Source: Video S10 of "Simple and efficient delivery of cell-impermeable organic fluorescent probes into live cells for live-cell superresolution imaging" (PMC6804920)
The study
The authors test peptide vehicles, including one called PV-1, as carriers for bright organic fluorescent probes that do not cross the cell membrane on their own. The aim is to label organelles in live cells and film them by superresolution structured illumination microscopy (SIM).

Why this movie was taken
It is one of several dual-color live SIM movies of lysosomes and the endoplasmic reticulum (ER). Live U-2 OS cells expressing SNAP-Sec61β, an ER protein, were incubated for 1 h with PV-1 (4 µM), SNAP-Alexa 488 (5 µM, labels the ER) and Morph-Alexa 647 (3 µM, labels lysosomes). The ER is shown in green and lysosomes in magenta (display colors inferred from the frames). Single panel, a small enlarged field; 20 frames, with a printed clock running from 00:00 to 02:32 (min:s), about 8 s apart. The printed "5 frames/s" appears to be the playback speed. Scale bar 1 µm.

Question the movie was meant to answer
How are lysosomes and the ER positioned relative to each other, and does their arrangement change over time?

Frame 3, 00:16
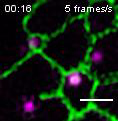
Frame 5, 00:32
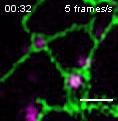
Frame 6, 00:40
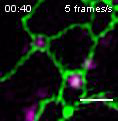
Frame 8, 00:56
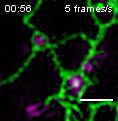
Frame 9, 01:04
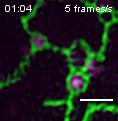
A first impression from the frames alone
A nearly fixed ER tip appears to drift slowly while its parent tubules are exchanged. Seen in frames: from 00:56 to 02:32 the tip stays within about 0.15 µm while its base relocates, its parent tubule merges onto it, leaving a corner, and a branch re-emerges at the same spot. An earlier tip, at 00:08-00:32, lies only about 0.2-0.3 µm away, so the same site may have persisted, apart from the rewiring around 00:40, with slow drift. The lysosomes move in different directions, so whole-field drift does not explain it. Inference: the ER may be pinned to a microtubule, adhesion, filament or unlabelled organelle, and the site retains its hold or is recaptured after network changes. A branch held under tension without a visible partner needs such an anchor.

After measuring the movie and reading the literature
ER branch tip stays put while network rewires
In one live human cell, the free end of one ER branch stayed within about 0.14 micrometres for 96 seconds while the branch came to hang from a different tubule, as if held by something not labelled in the movie.

What could not be tested comes first. No structure that might hold this ER tip was labelled, sampling is every 8 s, and no drug was used, so the cause is inference. The test that could be run, whether free ER tips in general move less than their bases, went against a general rule.

The peripheral ER is a net of membrane tubules under tension, where an unheld side branch should shorten. In this movie one branch beside the brightest lysosome kept its free end within 0.136 µm from 00:56 to 02:32, seen as an endpoint in 11 of 13 frames. The result holds at three thresholds and loosens to 0.24 µm at a harsh one. ER covered the spot in all 13 frames. In the S8 field only 3 of 602 tips kept ER at their spot through 12 further frames at the same threshold, although the present site was chosen after it was noticed.

The branch first hung from the tubule under the lysosome and then from one arriving from the left: one change of parent, with the branch appearing broken in the frame before it. The new parent later slid down to a corner or short stub at the tip in three frames, and the branch came out again. Up to f11 the base moved 0.51 µm while the tip moved 0.043 µm. In the six measurable frames from f12 on, base and tip were equally still at 0.109 µm, so the contrast rests mainly on the single hand-over and the corner frames.

The earlier tip lay about 0.23 µm away, and the late site was empty at 00:16. One site drifting slowly is not shown. Lysosomes moved differently and frames are not repeated. No lysosome-like signal sat at the tip.

A hold on something unlabelled is the best reading for this tip, about 70%; whether the same hold survived the hand-over, or was lost and recaptured, is even odds. S8 has two similar but selected tips; S9 and S11 are suggestive only, and S4 was not counted.

The paper shows the branch in two panels of Fig. 4j without comment; its text concerns lysosome capture. The supplement returned nothing on this movie. Fixed anchor points with tubules moving across them are known in plant ER, and reversible pinning is modelled for the mammalian network. What remains new is one tracked mammalian tip kept through one change of parent tubule; ten searches of open papers did not find one.

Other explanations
1. Loss and regrowth to the same place between frames, for example along the same microtubule. For: 8 s gaps, the broken branch in f11, the jump before f8. Against: ER at the site in all 13 frames. About 15%; still needs a fixed landmark.
2. A locally quiet patch of network with a passive stub that pauses by chance. For: the base is as still as the tip in the six measured frames of f12-20. Against: f8-11 base moves 0.51 µm with the tip within 0.043 µm; corner frames. About 10%.
3. The tip continues out of focus as a vertical tubule. For: one plane only. Not separable here; the point would still be fixed.
4. SIM motion artefact, drift or repeated frames. For: fringes in f4, f8 and f13; range grows to 0.24 µm at threshold 85. Against: smallest frame difference 17.6 grey levels, lysosomes move differently, stable at three thresholds. Under 5%.
5. A labelled lysosome holds the tip, as in the paper's S11. Against: no such spot. An unlabelled endosome remains possible.

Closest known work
NEAREST: PMC6395764 (opened, keyword passages), AnalyzER in plant ER: ER-plasma membrane contact sites as fixed anchors of the network, and persistent nodes 'that might transiently be associated with tubules or cisternae moving across the anchor points'. Same: a fixed point with tubules exchanging over it. Differs: plant cells; nodes, not a tracked free tip.
PMC11494354 (opened in part), COS7 and model: junctions reversibly pinned to static structures, junction sliding, tip catastrophe. Differs: pinning is simulated; no tracked pinned tip in the passages read.
PMC8355327 (keyword passages): two-way junctions attributed to links with organelles or cytoskeleton. Differs: not a tip through rewiring.
PMC5705721 (keyword passages): tubules under tension anchored at each end. Differs: fluctuation analysis.
PMC7090928 (abstract opening only): ER held at growing microtubule ends; moving tips.
LEFT AS NEW: only a tracked mammalian example of a free tip kept through one change of parent tubule.

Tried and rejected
Free tips generally stiller than bases: not supported in pooled tests. At lag 1 tips were lower than bases in all five movies; at later lags S9 was mixed (lag 4: tips 0.60, bases 0.50), with few tips. False spurs lower the tip values. Persistence over 12 frames in S8: tips 0.5%, bases 2.0%, random ER 8.0%. In this movie, 1 of 14 tips, 1 of 14 bases and 14% of random points lasted 12/12 at threshold 60. Base always more mobile than tip: fails for f12-20. Random scattering null: best recurrence 2.4 on average, 6 at most, against 10 observed, but it ignores continuity in time. Slow drift of one site from f2: rejected. Second possible site near (24,22), a bend in f1-10 and a tip in f11-18: seen only, not quantified. S4 site beside the scale bar: not counted.

